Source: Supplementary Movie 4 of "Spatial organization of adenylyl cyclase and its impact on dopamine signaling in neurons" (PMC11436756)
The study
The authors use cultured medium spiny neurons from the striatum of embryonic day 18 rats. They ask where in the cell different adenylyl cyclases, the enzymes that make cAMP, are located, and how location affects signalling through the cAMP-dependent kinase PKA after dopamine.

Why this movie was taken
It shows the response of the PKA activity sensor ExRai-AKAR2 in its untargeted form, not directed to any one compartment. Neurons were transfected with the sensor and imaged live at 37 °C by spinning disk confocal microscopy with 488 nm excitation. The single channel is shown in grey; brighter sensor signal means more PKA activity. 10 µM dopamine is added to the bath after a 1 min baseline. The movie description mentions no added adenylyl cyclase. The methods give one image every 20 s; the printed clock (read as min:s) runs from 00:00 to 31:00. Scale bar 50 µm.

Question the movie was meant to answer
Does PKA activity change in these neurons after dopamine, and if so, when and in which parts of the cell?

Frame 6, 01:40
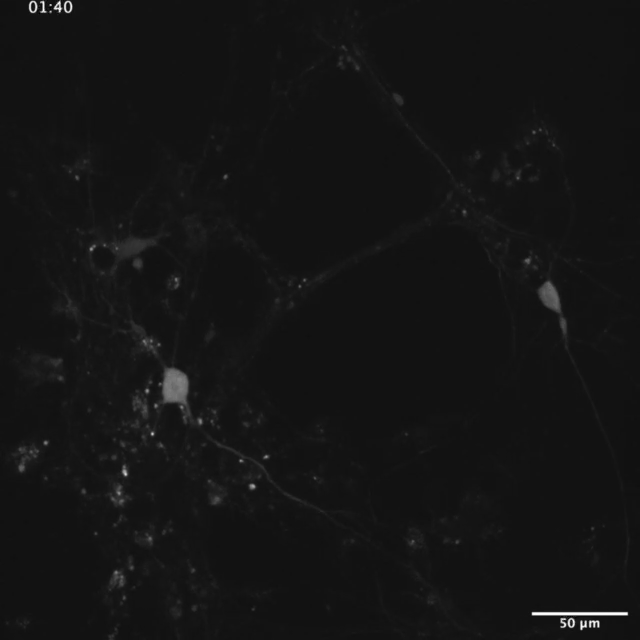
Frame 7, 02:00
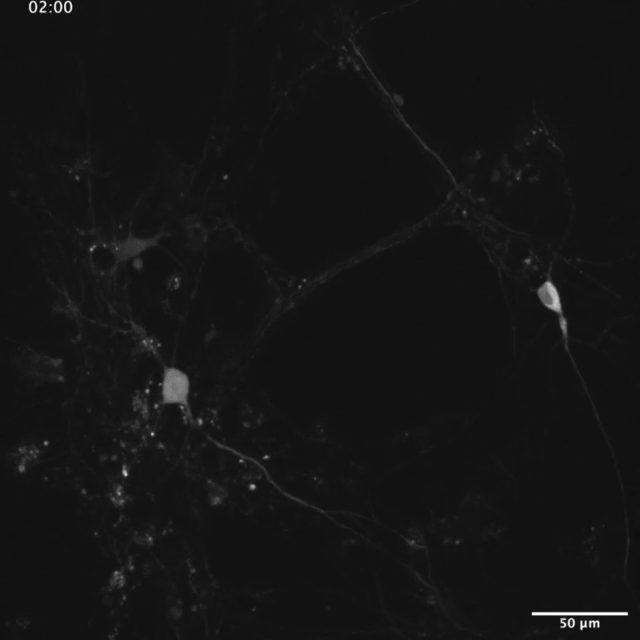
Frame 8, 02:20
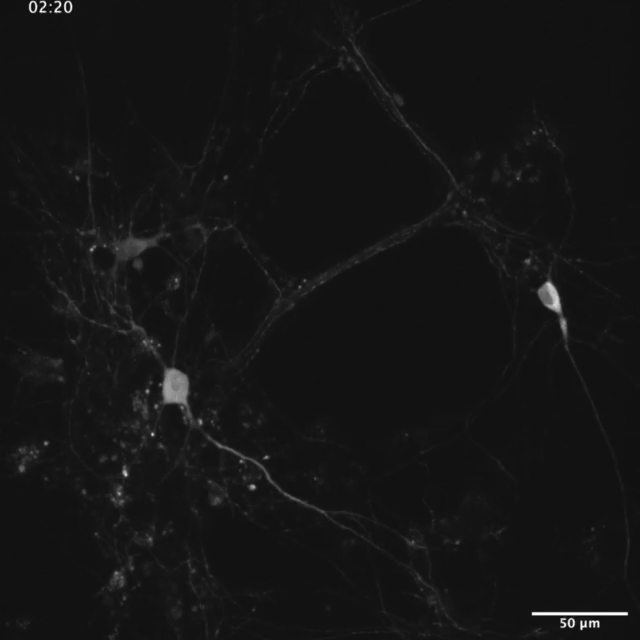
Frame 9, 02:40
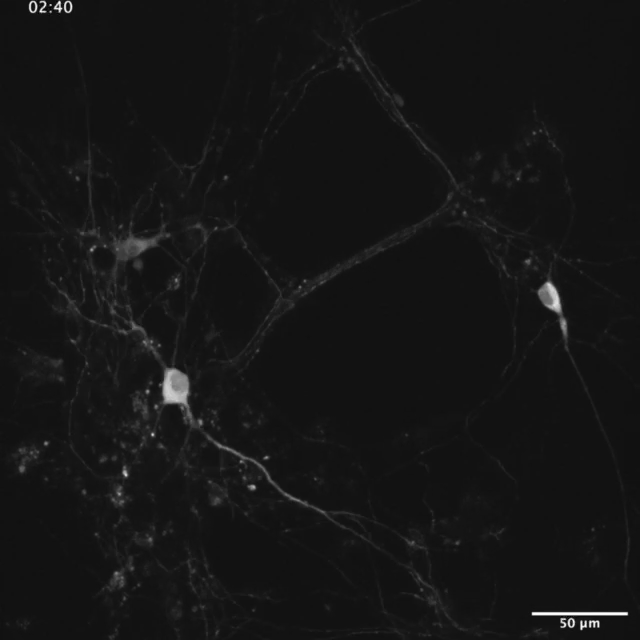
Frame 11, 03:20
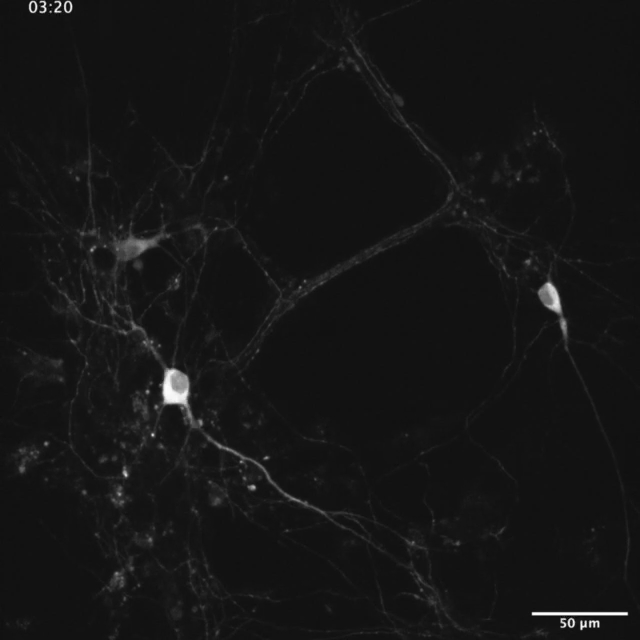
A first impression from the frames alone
Same dopamine, two response types: one neuron keeps PKA high for about 29 min, two cells adapt within about 8 min. Seen in frames: all three cell bodies brighten strongly. The second neuron (peak about 2.5 times baseline) and the dim cell (about 3.2 times) fall to about 1.4-1.5 times by 10-12 min, while the spindle-shaped neuron goes from about 3.4 to only about 2.8 times by the end. Steady puncta, and one cell holding while others fall in the same field, argue against global bleaching or dopamine loss as the main cause. Known: phosphodiesterases, receptor desensitization and DARPP-32 inhibition of phosphatase-1 shape PKA duration. Inference: the cells may differ in one of these, or in cell type (a D1 medium spiny neuron versus another striatal or glial cell). A near-saturated sensor in the spindle cell could also hide a fall in kinase activity.

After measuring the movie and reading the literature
One neuron holds its dopamine response longer
After the same dopamine dose, 1 of 3 measured cell bodies responded first and kept most of its PKA sensor signal for half an hour while the other 2 fell back within minutes, a difference between cells whose cause this movie cannot settle.

The cause of this difference is untested: the movie has no calibration, marker or inhibitor. What is seen is three cell bodies in one field, all brightening after one dopamine dose, of which 1 of 3 stays bright and 2 of 3 adapt. The spindle-shaped neuron's cytoplasm rises to 3.6 times baseline and is still at 3.0 times at 31 min, keeping 77% of its rise; the second neuron keeps 30% and the dim cell 18%. The latter two half-fell by 7.7 and 6.0 min on the clock. Region choice does not matter, the spindle is not clipped, and a 17-23% dimming of inert bodies cannot make one cell hold.

The first wording was too strong. The spindle dips at 11 min and recovers. Its process loses more than its soma, and a thin branch that seems to join it adapts like other neurites, though it may only cross. Field patches look two-grouped at 10 min but not at 30 min, and share cells. "Two response types" is therefore not shown.

The spindle soma also responds first (half-rise 1.83 against 2.45 and 2.56 min). Uneven dopamine arrival is unlikely but not excluded: an unconnected neurite close to its left responds late and adapts.

I first favoured partial saturation, because one fixed saturating curve maps the dim cell's trace onto the spindle's. A control removed that argument: synthetic traces with truly slower shut-off fit equally well. Two results weigh against a simple ceiling. The spindle's dip and rebound leave the curve, and 10 of 110 patches with usable baselines rise further than the spindle, several of which then adapt strongly; thin-neurite folds are uncertain. I now put slower net shut-off at about 45% and strong drive with partial saturation at about 35%. Cell type could underlie either.

The paper uses this movie only for cytoplasm before nucleus and plots mean peak-and-plateau curves. No single-cell durations were found, while the review file admits wide spread. The nearest paper opened already reports broad single-neuron variation in PKA responses to 10 µM dopamine, partly from D2-like receptors. Striatal subtypes differ in cAMP decay and DARPP-32-dependent PKA output. What remains new is one sustained cell beside two adapting ones. The per-cell forskolin/IBMX step described in Methods, with decay times from the many cells already recorded, would show whether saturation explains it and whether classes exist.

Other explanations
1. Stronger drive with partial saturation of sensor or kinase, about 35%. For: earliest onset with smallest fall; a fixed saturating curve from the dim cell reproduces the spindle trace (R2 0.96; 0.82 after dopamine), and a decay-only fit predicts 0.59, 0.91, 0.97 at frames 7-9 (observed 0.82, 0.91, 0.97). Against: this test does not discriminate. Synthetic traces with truly slow shut-off fit as well (0.77, 0.92, 0.82 after dopamine for onset 0, 1, 2 frames earlier); unconstrained decay fits predict the rise poorly in several cases; the second neuron as template gives 0.68; other patches exceed the spindle's fold and still adapt.
2. Cell type (D1, D2, mixed, interneuron, glia) as the upstream cause, about 40%, compatible with either account. No marker; shape is not diagnostic.
3. Dopamine arriving first or more strongly on the right, about 10%. For: the early patches lie on the upper and right side. Against: an unjoined neurite about 20-50 px left of the soma half-rises at 2.21 min and keeps 0.26, like distant cells. My earlier left-hand control region also included the branch that may be the spindle's own.
4. Bleaching, focus or display artefact, about 5%. Dimming is too small and goes the wrong way; no spindle clipping. Focus cannot be excluded for the shared dip near 11 min.
5. Sensor expression: baselines 52 (spindle), 84, 29 do not order the decays, but n is 3 and basal PKA is unknown.

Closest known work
Nearest: PMC4140213 (opened, passages). 10 µM dopamine, PKA sensor, single rat cortical neurons. Same: broad cell-to-cell spread in response; D2-like receptors lower amplitude and velocity and contribute to the spread. Differs: pyramidal cells in slices, amplitude and rise rather than 30-min retention. Left as new: only one example of duration varying between neighbouring cultured striatal cells.
- PMC3831346 (opened, passages): mouse striatal slices; cAMP half-decay after brief forskolin 2.5 min in D1 and 4.3 min in D2 neurons, difference nearly abolished by IBMX; DARPP-32 said to prolong PKA responses. Differs: pulses, cAMP decay, and D2 cells did not respond to dopamine uncaging.
- PMC4596023 (opened, passages): PDE10A inhibition raises cAMP in D1 and D2 neurons but gives strong PKA signals in D2 only, requiring DARPP-32. Differs: no dopamine.
- PMC11436756 (source, opened): averages only.
- PMC7353043 (not opened; abstract opening): single-cell PKA heterogeneity in stromal cells.

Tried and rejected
- Saturating-curve test as proof of saturation: withdrawn, because synthetic slow shut-off passes it equally.
- Fully pinned sensor in the spindle: rejected by its dip and recovery.
- Uniform bleaching: corrected, contrast kept.
- Spindle pixel clipping: none.
- ROI choice: three thresholds and whole box agree.
- Dopamine arrival gradient: made unlikely, not excluded; the cleaner control is one unjoined neurite.
- Two clean classes at all times: supported at 10 min only, on non-independent patches.
- Whole-cell retention: not supported; process falls more than soma, and an apparently joined branch adapts.
- Per-patch folds with baselines of 1-3 grey levels: discarded as unreliable.

